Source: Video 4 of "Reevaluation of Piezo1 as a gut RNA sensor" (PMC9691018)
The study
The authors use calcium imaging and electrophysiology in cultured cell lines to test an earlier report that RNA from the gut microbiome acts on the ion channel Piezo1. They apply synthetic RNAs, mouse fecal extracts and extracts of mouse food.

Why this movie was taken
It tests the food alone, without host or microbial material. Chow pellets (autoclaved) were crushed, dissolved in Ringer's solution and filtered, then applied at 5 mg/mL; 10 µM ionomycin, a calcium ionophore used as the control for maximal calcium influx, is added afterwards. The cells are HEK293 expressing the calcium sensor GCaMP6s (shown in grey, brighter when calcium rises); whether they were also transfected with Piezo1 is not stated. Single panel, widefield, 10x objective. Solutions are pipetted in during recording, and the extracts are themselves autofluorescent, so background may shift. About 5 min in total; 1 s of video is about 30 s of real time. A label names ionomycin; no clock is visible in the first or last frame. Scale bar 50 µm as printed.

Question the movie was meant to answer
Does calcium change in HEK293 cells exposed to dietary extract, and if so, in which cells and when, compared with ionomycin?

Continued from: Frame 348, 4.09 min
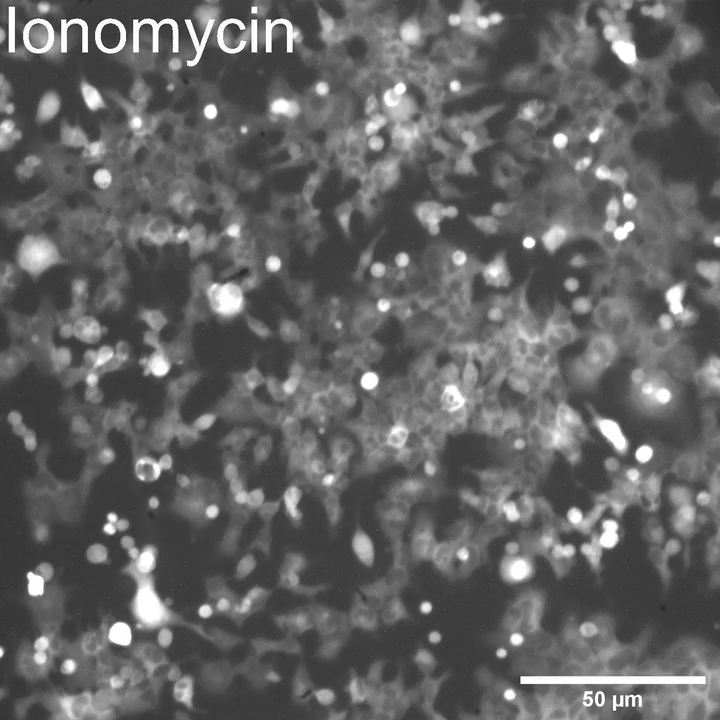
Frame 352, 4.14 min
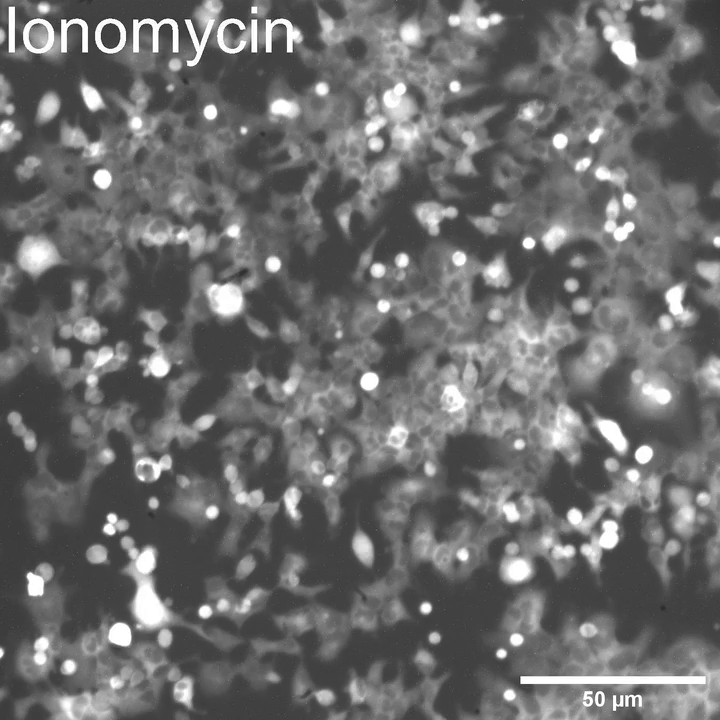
The HEK293 sheet holds its calcium load under ionomycin rather than climbing further. The centre and centre-right cells look slightly brighter than at 4.09 min, but this is what image-to-image carry-over predicts for a population that has already levelled off, so no continuing calcium rise need be invoked. The round cells have also levelled off, and more than half of them now sit at the display limit, where a further rise could not be seen.

The level probably combines a sensor approaching saturation with calcium entry and pumping coming close to balance. Ionophore-emptied stores may also open store-operated channels, helping to hold calcium high. No cell clearly recovers, unlike during the extract's asynchronous transients.

Nuclei stay darker than cytoplasm in many cells, and the sheet keeps its signal and shape, so the calcium load has not yet caused visible lysis or loss of sensor.

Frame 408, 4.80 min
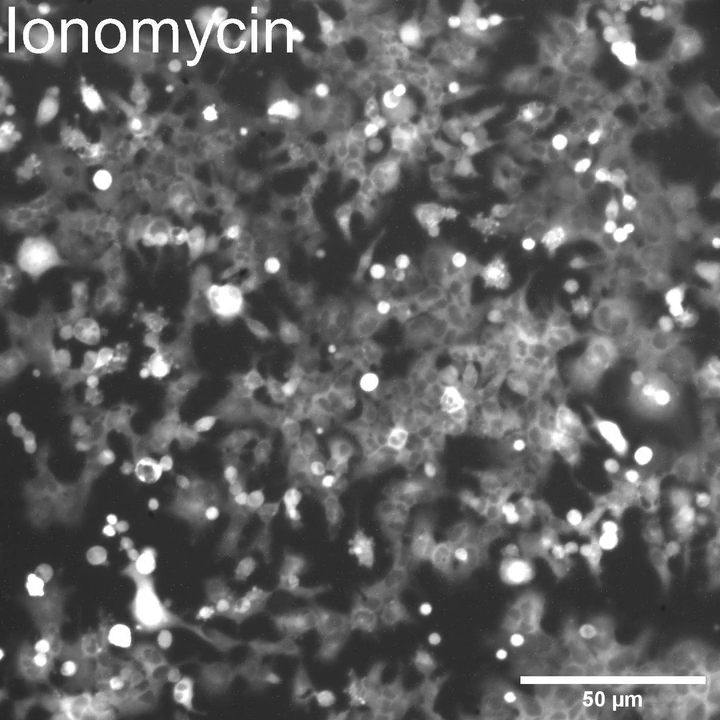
The HEK293 cells now hold a sustained calcium load that is beginning to deform some of them. GCaMP6s stays high across the attached sheet with no collective recovery: measured against the gaps it drifts down only a few percent after about 4.35 min, so ionophore-driven supply still matches pumping. The gaps darken gradually, probably as bath fluorescence disperses, so most of the apparent dimming of the sheet is not calcium clearance.

From about 4.4 min, roughly 20 seconds into the ionomycin response, some cells lose their smooth outlines. The spindle-shaped cell below centre shows its first small buds at 4.39 min and is a knobbly cluster by 4.80 min, and cells in the upper left, left and right of centre also grow small, rounded protrusions. This looks like membrane blebbing. In lymphoma cells ionomycin disrupts actin, and membrane particles begin to be shed within 50 seconds, although calpain's part there could not be confirmed (PMC3918691). Here high calcium probably loosens membrane from cortical actin, perhaps through calpain or PIP2-cleaving phospholipase C, while myosin contraction or swelling pushes it outward. The blebbed cells keep much of their sensor, so they have not fully lysed. No comparable widespread blebbing followed the extract, consistent with its briefer, milder calcium rises.

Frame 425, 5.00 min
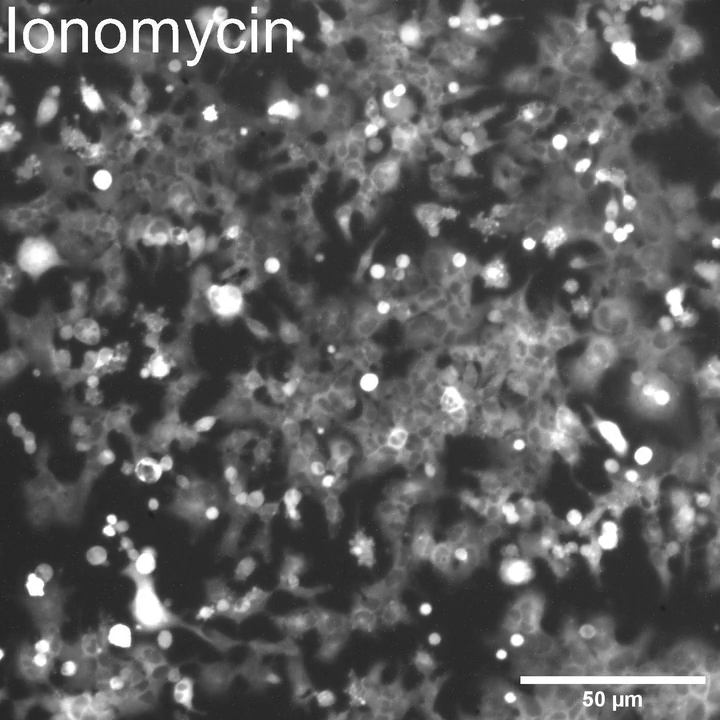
The HEK293 cells hold their calcium load to the end, with no collective recovery about a minute into ionomycin. GCaMP6s in the attached sheet stays close to its 4.80 min level, and no cell clearly fires or recovers, so ionophore-driven supply and pumping are probably near balance. A near-saturated sensor could hide further rises, however. Blebbing goes on slowly: the cluster below centre becomes more deeply lobed, cells right of centre and in the upper left grow steadily knobblier, and a new bud enlarges on a cell in the upper right. The blebbed cells keep their sensor, so there is still no visible lysis.

This steady plateau contrasts with the food response. The extract raised calcium in most attached cells, patchily and over about half a minute, then let it fall to scattered transients, while ionomycin recruited nearly all of them within seconds and kept them high. Adding soluble chow components, without added host or microbial material, is thus enough to evoke calcium signals here, although this recording has no vehicle addition to set aside flow. Without a matched Piezo1-negative or receptor-blocked comparison, the route remains open.

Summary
HEK293 cells keep cytosolic calcium low with plasma-membrane and ER pumps. Calcium rises when channel entry or store release outpaces them, and GCaMP6s reports this within about a second, although each displayed image carries over half of the one before. Before extract, attached cells stayed dim and only a few round cells changed. Autofluorescent extract reached the bath at about 1.00 min as a brief concentrated pulse. By 1.05 min scattered attached cells raised calcium; about a third of the sheet had responded by 1.16 min and nearly two thirds by 1.36 min. The response peaked near 1.5 min, fell fastest between 1.85 and 2.1 min, and was about four-fifths gone by 2.17 min without a marked washout, though the bath glow also sank. Different cells, at least one of them for a second time, kept firing asynchronously until about 3.9 min, probably through IP3-driven release from refilled stores, although intermittent channel entry would look similar. Ionomycin, which moves calcium across membranes without receptors or channels, raised calcium in nearly the whole sheet within about three seconds, by 4.03 min. Attached cells were essentially at plateau at once, round cells a few seconds later. Calcium then stayed high to 5.00 min while some cells blebbed from about 4.4 min, with no visible lysis.

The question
Yes: calcium rises in HEK293 cells exposed to dietary extract. Scattered attached cells respond by 1.05 min, most by 1.36 min, mostly recovering by about 2.2 min, with asynchronous transients lasting until ionomycin. Ionomycin is faster, more uniform, larger and sustained (4.03 to 5.00 min). About four-fifths of the sheet it lights had clearly responded to food, at a little over half the ionomycin signal on average; about a fifth had working sensor but responded weakly or not at all. Cell-confined signal beside darkening gaps rules out autofluorescence as the explanation. The movie answers when and in which cells clearly, but cause only partly, because it has no vehicle or flow control. In the companion recording of HEK293 cells given fecal extract, the cells stayed dim for more than 30 seconds after the bath brightened, so adding solution does not by itself trigger an immediate response. The sensor may be near saturation under ionomycin, so these fractions are of signal, not of calcium. The movie cannot implicate or exclude Piezo1.

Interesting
1. Attached cells keep firing asynchronously for nearly three minutes after extract arrives, and at least one compact cell fires again after full recovery. This could mean lingering agonist driving IP3 oscillations, or ATP passing between neighbours. The activity is clear; its cause is uncertain. Test with calcium-free bath, phospholipase C or Gq inhibitors, apyrase and a vehicle control.

2. Extract recruits the population patchily and over about half a minute, and about a fifth of the sheet that ionomycin lights barely responds. Cells may differ in receptors, stores, Piezo1 (if transfected) or extract exposure, which came as a brief pulse. I am fairly confident of the heterogeneity. Test with repeated uniform perfusion, asking whether the same cells respond, then stain them for candidate receptors.

3. Some cells bleb about 20 seconds after ionomycin yet keep their sensor, and blebbing is still developing at the end. High calcium may loosen membrane from cortical actin through calpain or PIP2 cleavage. Blebbing is likely; the mechanism is a guess. Test with actin and PIP2 reporters, calpain inhibitors, blebbistatin and a membrane-impermeant dye.

